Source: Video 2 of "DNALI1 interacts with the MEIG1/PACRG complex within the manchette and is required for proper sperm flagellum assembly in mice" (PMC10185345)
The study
DNALI1 is a light intermediate chain of axonemal dynein, related to an inner dynein arm protein of Chlamydomonas. The authors ask what it does in male germ cells. They made conditional knockout (cKO) mice in which Stra8-iCre, active only in male germ cells, inverts a gene-trap cassette in intron 1 of Dnali1, and examined their testes, sperm and fertility.

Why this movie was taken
It is part of the routine sperm assessment of adult males after breeding tests. Sperm were washed out of the cauda epididymis into PBS at 37°C and viewed by light microscopy. This file is the cKO sample, as labelled in the frame; a companion movie shows a control mouse at the same dilution. There is one panel, with no fluorescent marker; the image is transmitted light. The scale bar is 100 µm (printed "100uM"). No clock is printed, and the frame interval is not stated. The caption says "movies", so the file may hold more than one clip.

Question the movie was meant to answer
How many sperm are in the field, and do they move, and if so how, when germ cells lack Dnali1?

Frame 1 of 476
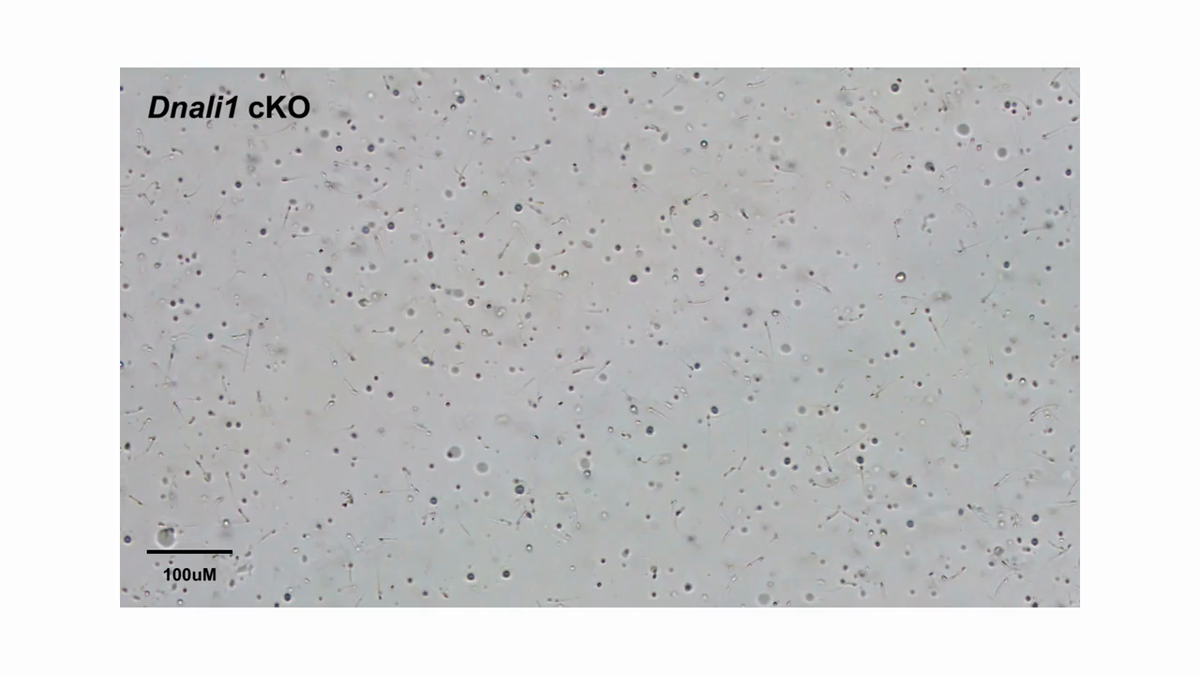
The system is the mature sperm store of a male mouse, washed out of the cauda epididymis. Each sperm normally swims by bending a 9+2 axoneme: ATP-driven dynein arms slide neighbouring doublet microtubules, and the midpiece mitochondria and glycolytic enzymes in the principal piece supply ATP. Inner-arm dyneins mainly shape the bend, outer arms add power. DNALI1 resembles an inner-arm light chain, so its loss in germ cells could weaken the beat or, if it also serves in spermiogenesis, disturb tail building and head shaping.

Sperm reached the epididymis in this cKO male, because many small dark heads with attached tails lie scattered singly across the field. Many tails look straight, others hooked or folded back. The visible tails mostly span some 35–50 µm against about 120 µm for a whole normal mouse sperm, which suggests short or bent flagella, although thin principal pieces may simply be lost at this magnification and focus. Round bodies, mostly around 6 µm with some larger, are as conspicuous as the sperm; they could be shed germ cells, cytoplasmic droplets or residual bodies, or blood cells from dissection. One frame cannot show whether any flagellum beats, and judging the count needs the control.

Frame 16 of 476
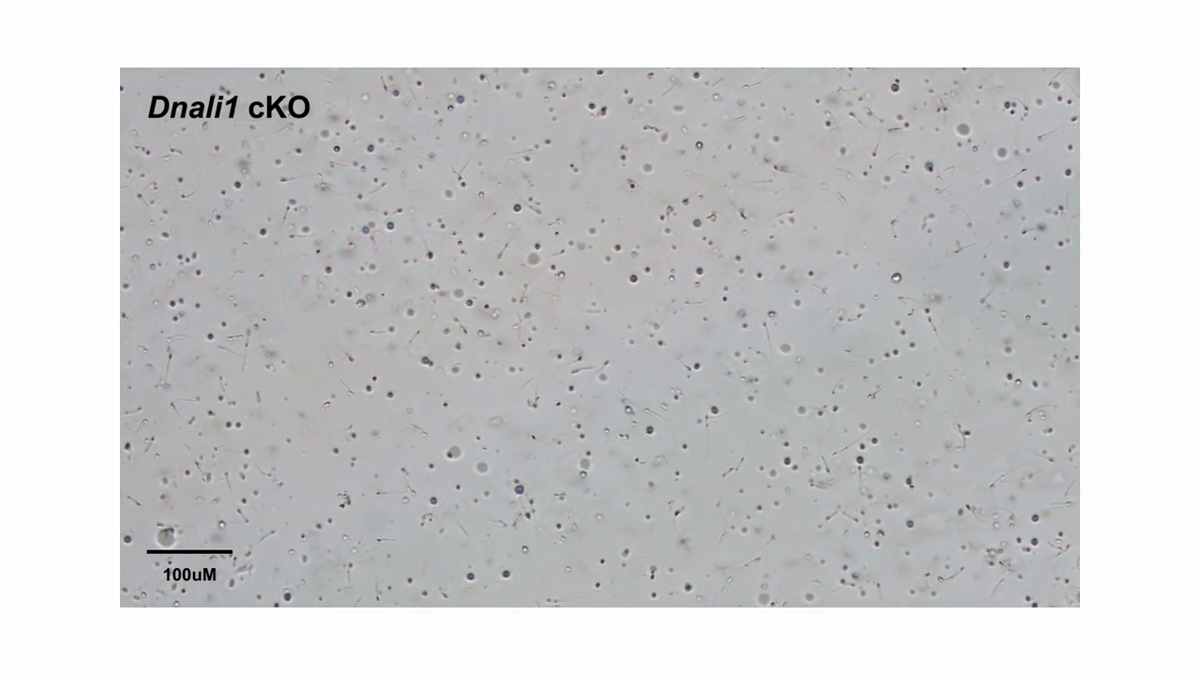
The cKO sperm are carried, not swimming: most heads slide a few micrometres, typically about 3 µm and up to 5 µm, all toward the same side whichever way the head points, and each flagellum keeps its straight, hooked or folded shape. A beating axoneme would pass bends along the tail and push each cell along its own axis, so the dynein arms here are probably not producing coordinated doublet sliding.

A refractile round body right of centre shifts about 5 µm the same way, as expected of weak flow. Many of the dark, sharply edged round bodies move less than half a micrometre, so they have probably settled on or stuck to the glass, while the sperm beside them are still free in the fluid. Such shared drift of a sperm should not count as motility.

If playback is near video rate, this is roughly half a second, enough for normal mouse sperm to beat several times and travel tens of micrometres. The interval is unstated, however, and slow or intermittent twitching is not excluded. Stillness also cannot separate faulty inner arms from misbuilt flagella, low ATP or dead cells.

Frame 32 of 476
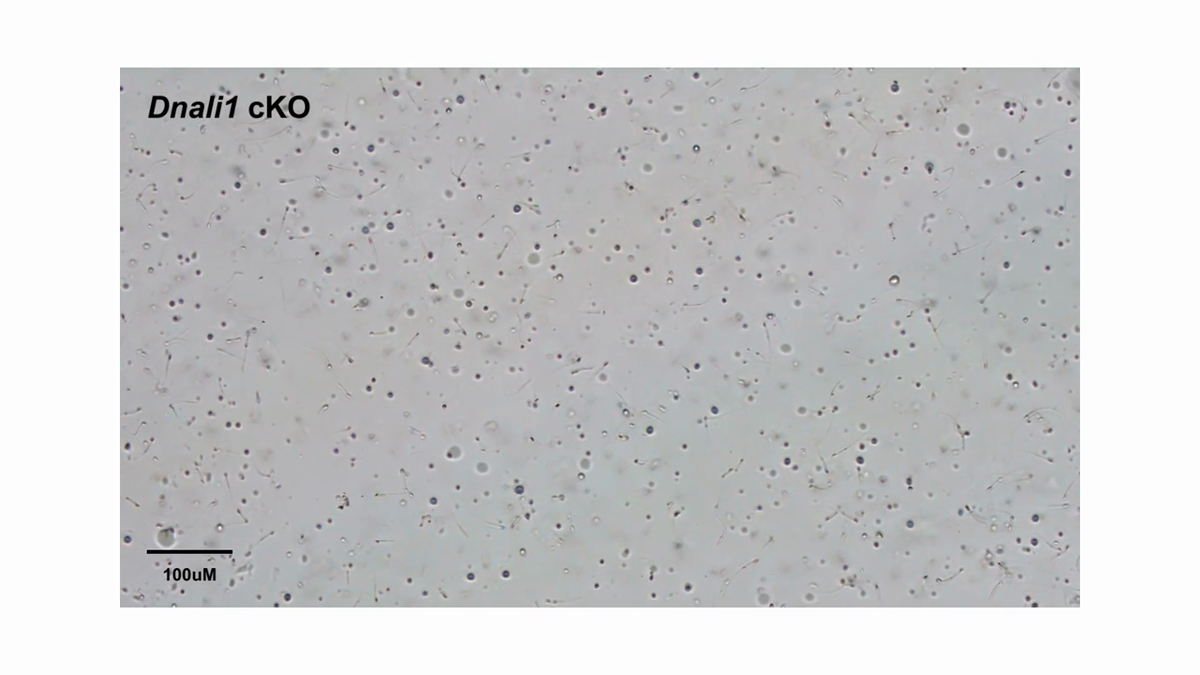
The cKO sperm remain immotile and keep drifting as passive cargo: heads move on by about 2 µm, the fastest by nearly 5 µm, in one common direction, while their straight, hooked or folded tails hold the same outlines with no bend travelling along them. The refractile body right of centre slides about 4 µm the same way, so sperm and loose bodies share one weak flow. Many dark round bodies do not join it and give a fixed reference beside the moving sperm.

Because most sperm slide with the fluid, their stillness cannot be blamed on sticking to the glass; these are mostly cells free to swim. Even a mouse sperm held by its head can keep its flagellum beating. The failure therefore more likely lies in the flagellum or its energy supply, or the cells are dead. Very small tail movements could still be missed at this magnification.

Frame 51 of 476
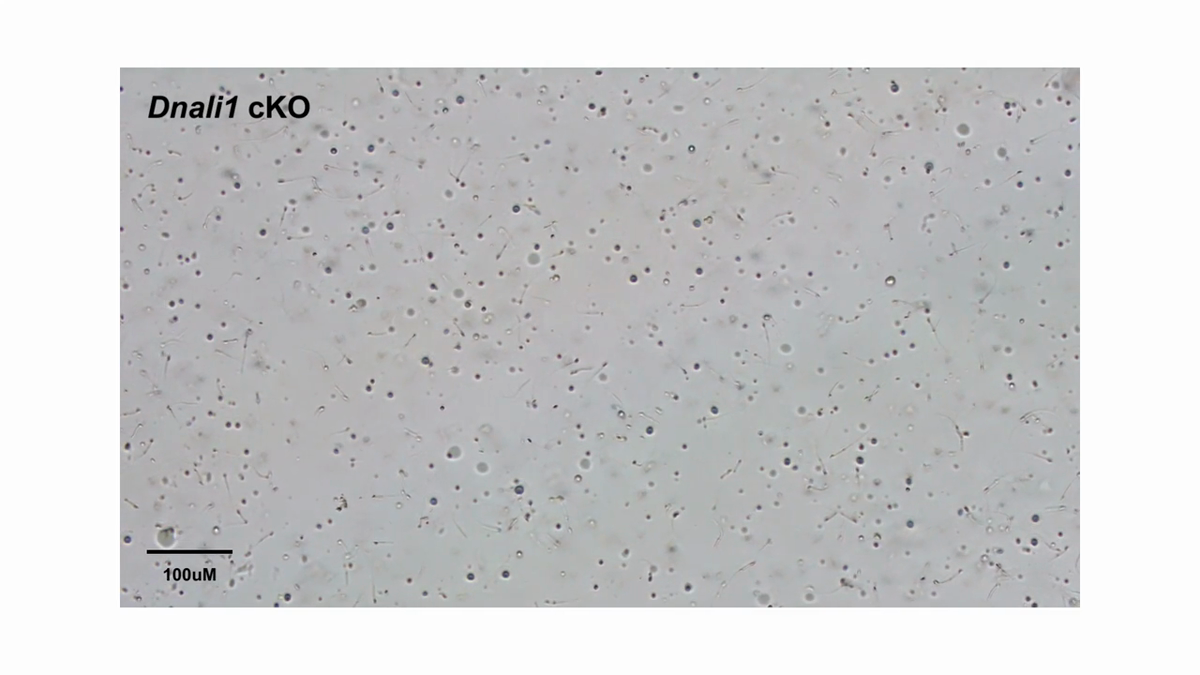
The cKO sperm again show no detectable swimming or beating. The long straight-tailed cells left of centre and the bent one toward the lower right slide only about 1.5 µm, the hooked cell below the refractile body about 4 µm, and I can follow no bend travelling along a flagellum. Their failure to restart over roughly the first tenth of the file makes brief pauses between bouts of beating less likely, although rare or very small twitches remain possible.

Sperm and loose material still share one current: the refractile round body slides another 4 µm or so in its earlier direction, and several flagellum-free bodies in the upper field shift by similar amounts the same way. Such slow, shared movement fits passive drift, with each cell's speed probably set by its height above the glass or by light contact with it.

The unchanged mixture of straight and hooked tails suggests that at least some bends are fixed deformities rather than phases of a beat. They could arise during tail assembly, epididymal storage or handling in PBS, so they do not by themselves identify an axonemal defect.

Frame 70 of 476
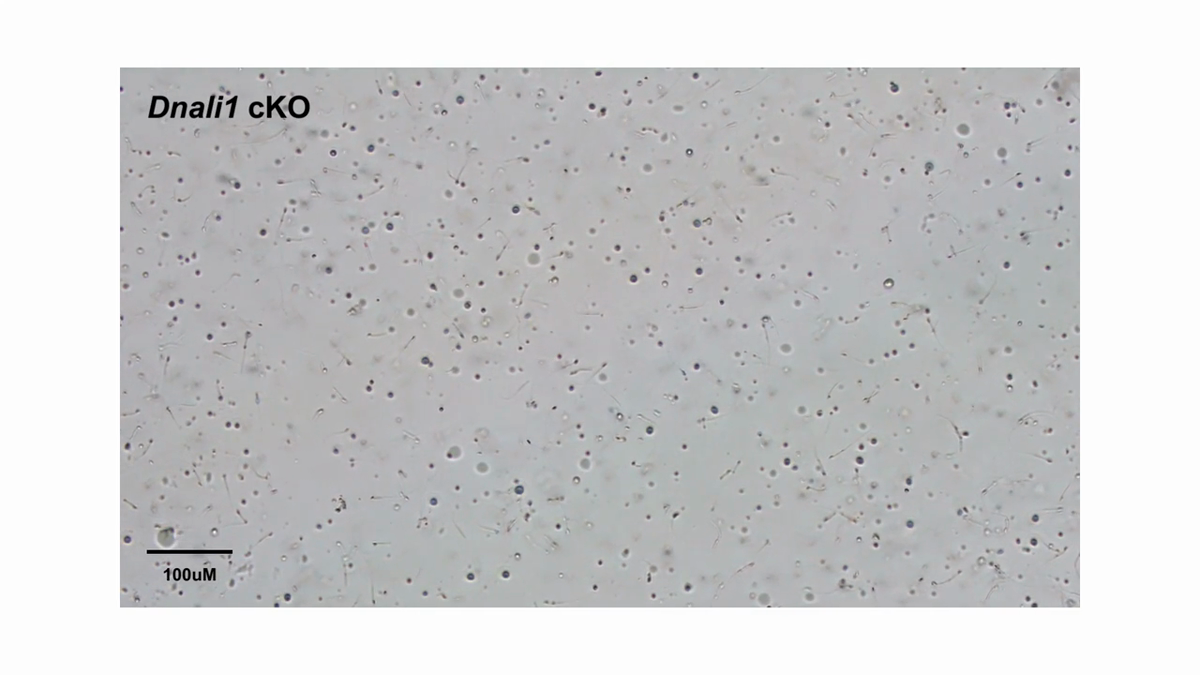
The cKO flagella still generate no visible beat. The hooked sperm just below the refractile body, the long straight tails left of centre and the bent cell further down keep their shapes while sliding about 1–3 µm with the fluid, so nothing here indicates coordinated dynein-driven bending. Extra fine strands seem to appear beside one or two tails, but they look like image sharpness changing, or neighbouring sperm drifting past each other, rather than a bend moving along a flagellum.

Passive transport continues: the refractile body drifts about 4 µm further along its earlier path, a small dark body in the upper field moves a few micrometres the same way, and a blurred clump is now visible at the upper right corner.

A sperm to the right of the refractile body, with a faint tail, hardly moves, so it is probably lightly held or lies in slow fluid near the glass. It shows no more bending than the drifting cells, so free and held sperm look equally idle. A dead or energy-depleted sample remains possible.

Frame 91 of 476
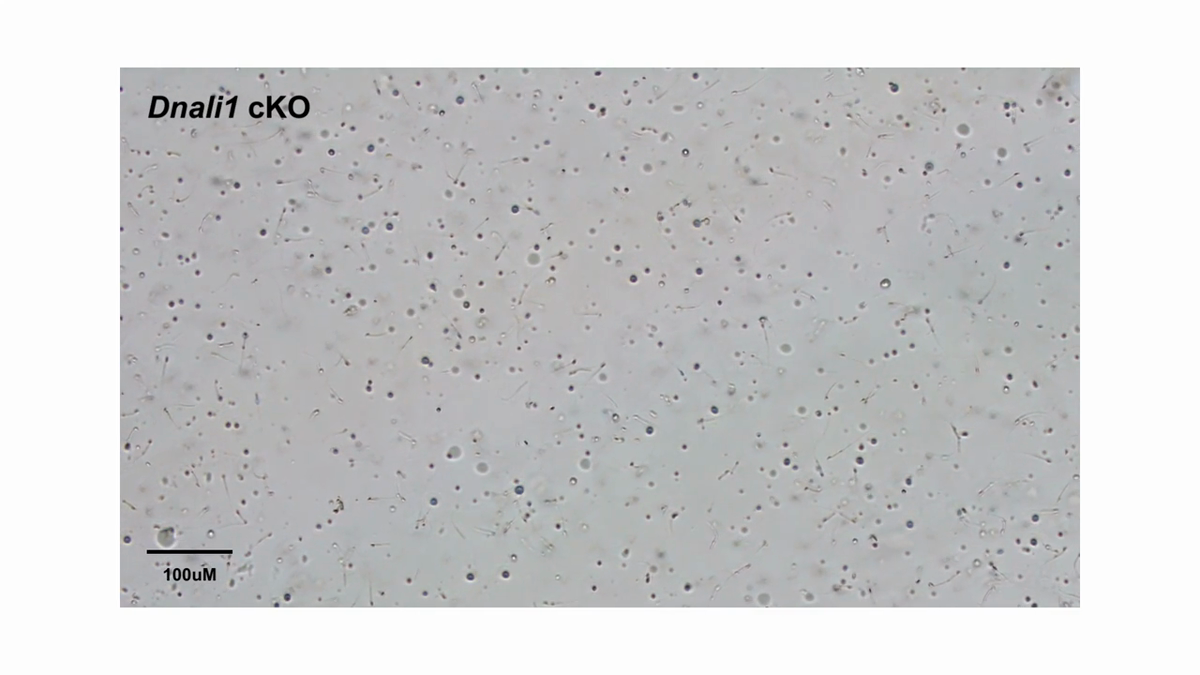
The cKO sperm stay immotile: no flagellum I can follow passes a bend, and the hooked cell below the refractile body, the bent cell further down and the straight tails left of centre keep their shapes while sliding roughly 2–3 µm. With nearly a fifth of the file covered, coordinated beating looks absent across the sample rather than paused in a few cells, though small twitches could still escape detection.

Flow remains the only clear source of movement, and it carries sperm and debris alike. The refractile body moves about 4 µm, the fastest sperm slightly more, and the blurred clump at the upper right also advances the same way.

The faint-tailed sperm near the refractile body joins the drift too, but by under 2 µm, so it is free or only lightly held and lies in slower fluid. Attachment should not stop a working axoneme from bending in any case.

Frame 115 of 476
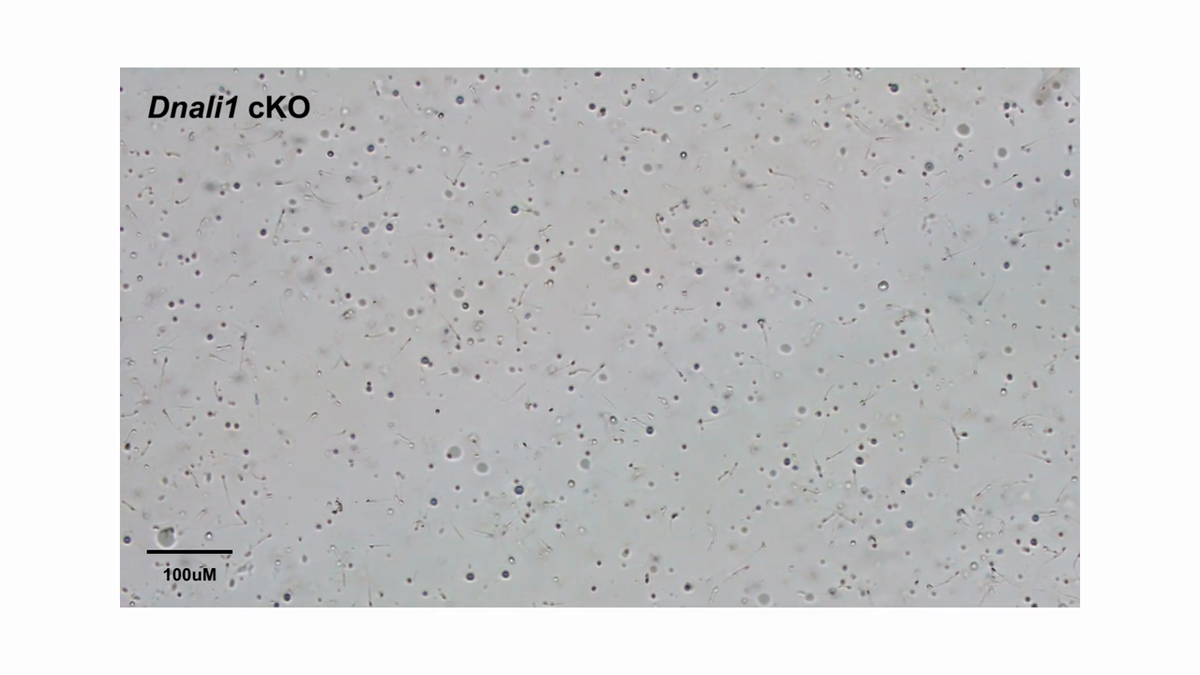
The cKO sperm still show no swimming or flagellar beating, now through about a quarter of the file. The straight-tailed cells left of centre and the bent one toward the lower right keep their shapes while sliding about 1 µm, with no bend passing along them. The hooked cell below the refractile body shifts about 3 µm without changing shape, in the common direction and at nearly the speed of the refractile body, so it is being carried rather than propelled.

Flow carries the loose bodies at different speeds. The blurred clump at the upper right and a blurred dark body at the upper left move clearly faster than the sharper refractile body, which shifts about 4 µm, all in much the same direction. Fluid slows near glass, so the blurred bodies probably lie farther from the surface in faster flow, and most in-focus sperm probably lie close to the glass in slower fluid, free or only lightly held. Because they can be moved by so weak a current, contact with the glass does not explain why their flagella fail to bend.

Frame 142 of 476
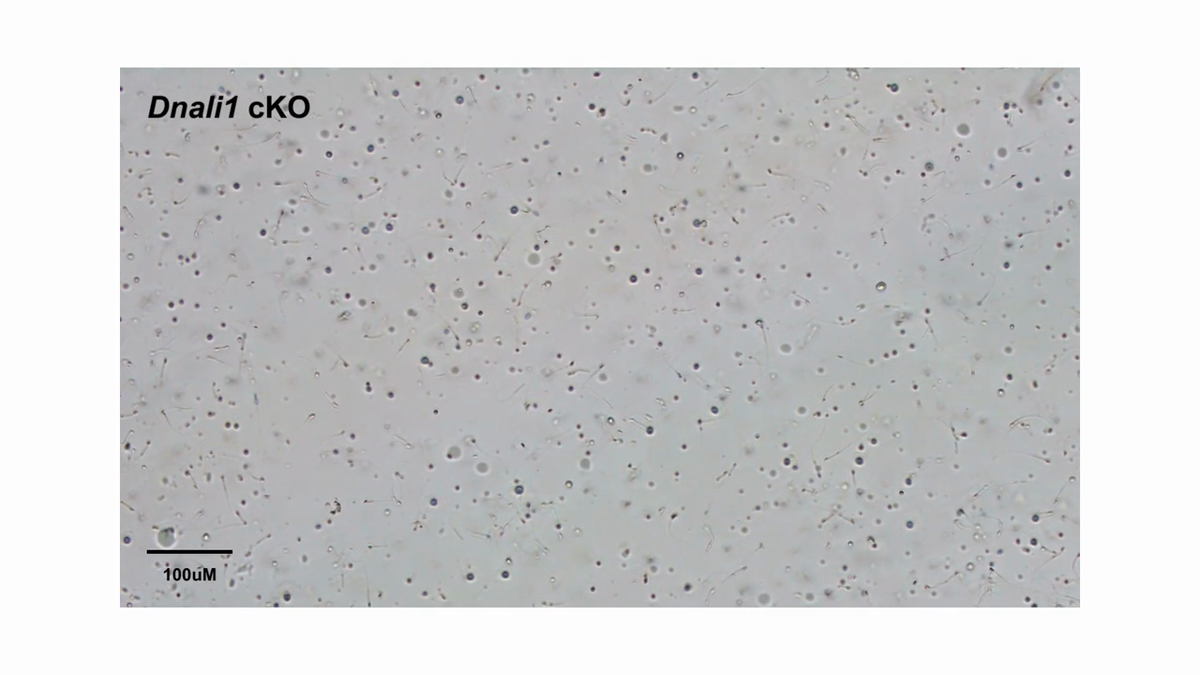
The cKO sperm remain immotile through about 30% of the file. The hooked cell below the refractile body slides 2–3 µm and the straight-tailed cells left of centre and the bent cell toward the lower right 1–2 µm, all with unchanged shape, and no flagellum I can follow passes a bend. Slight differences in how sharply thin tails show are no larger than flicker, so they are not evidence of dynein-driven bending.

Flow carries sperm and loose material at graded speeds: the refractile body moves about 3 µm, small dark bodies in the upper field about 2 µm, and the blurred upper-left body and upper-right clump roughly 7–10 µm, all much the same way. The clump now shows an elongated, strand-like part, perhaps tangled sperm or tissue from the dissection, but it only drifts. The sample therefore looks mechanically passive, though stillness alone still cannot distinguish an axonemal fault from energy loss or death.

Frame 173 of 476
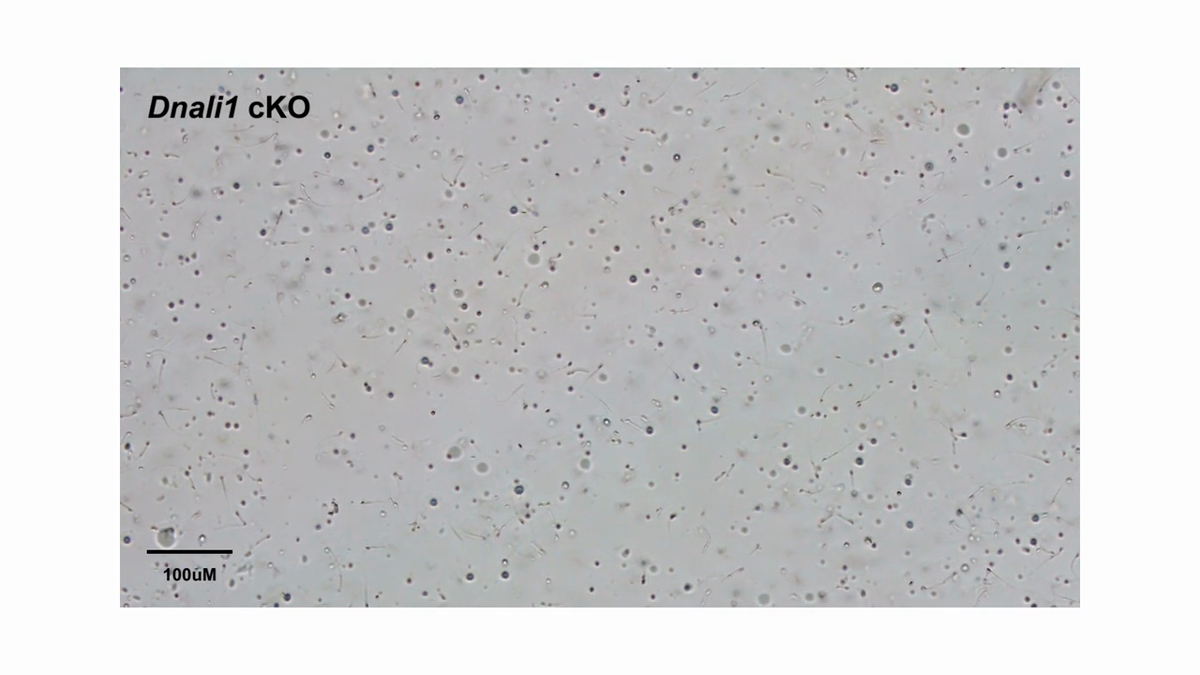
The cKO sperm stay immotile past a third of the file, with no new behaviour. In the upper left field, a V-shaped pair of neighbouring sperm, a short straight-tailed cell and several hooked ones keep their own tail shapes while sliding with the fluid. The two members of the V drift at different speeds, so their arrangement shifts slightly although neither flagellum bends. The hooked cell below the refractile body moves about 3 µm and the bent cell toward the lower right about 2 µm, also without changing shape. A working axoneme would keep changing tail shape as dynein switched sliding from one side to the other, so the flagella look mechanically idle, whether straight or bent. That makes tail deformity alone an incomplete explanation, because the straighter tails are still too.

Passive drift persists: the refractile body moves about 4 µm and sperm typically about 2 µm, while dark round bodies beside them stay put. The movie still cannot separate inactive dynein or faulty axonemes from low ATP or cell death; viability, ATP and ultrastructure tests would be needed.

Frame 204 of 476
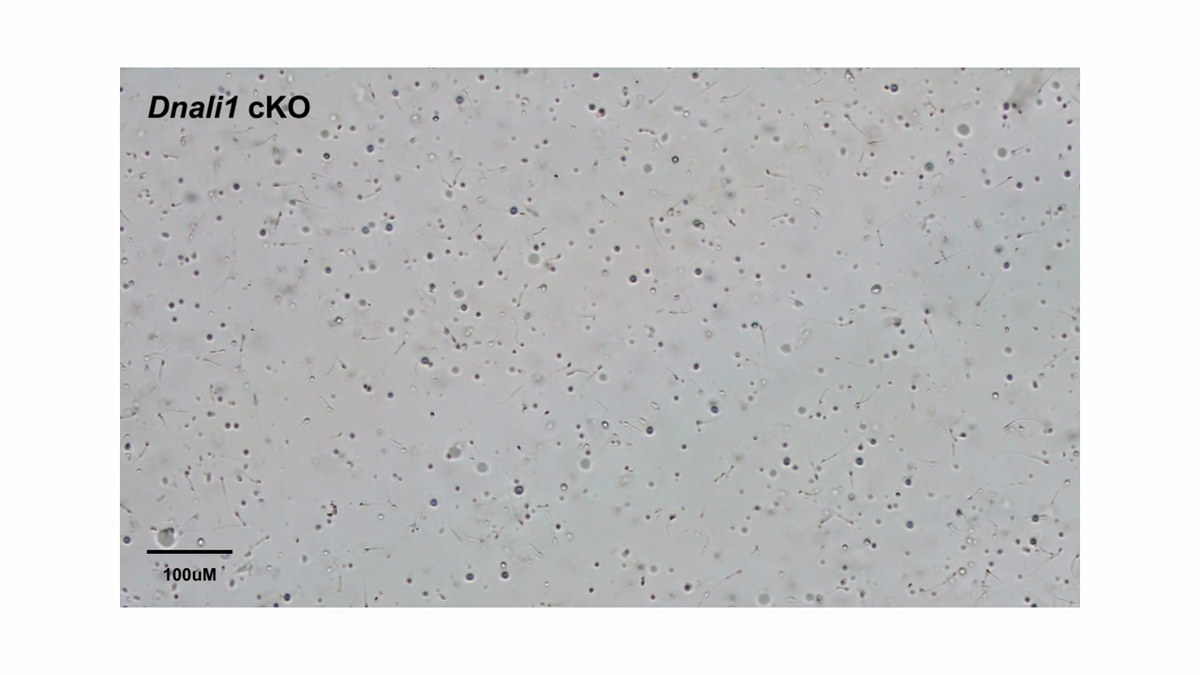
The cKO sperm are still immotile at about 43% of the file. The hooked cell below the refractile body, the straight-tailed cells left of centre and the bent cell toward the lower right keep their tail shapes while sliding only 1–2 µm, and no flagellum I can follow passes a bend. A looped, strand-like outline near the right edge, formed by one or more curved tails, also keeps its shape as it drifts about 2 µm. Some thin tails look fainter, but this matches changing image sharpness.

Passive flow is weakening a little: the refractile body shifts about 3 µm, somewhat less than over the previous, equally long interval, while small dark bodies in the upper field move about 1–3 µm and the blurred upper-right clump several micrometres. As drift weakens, no sperm shows independent movement beneath it, so flow is unlikely to have masked slow swimming. The cause, whether inactive dynein, faulty tail structure, low ATP or death, remains unresolved.

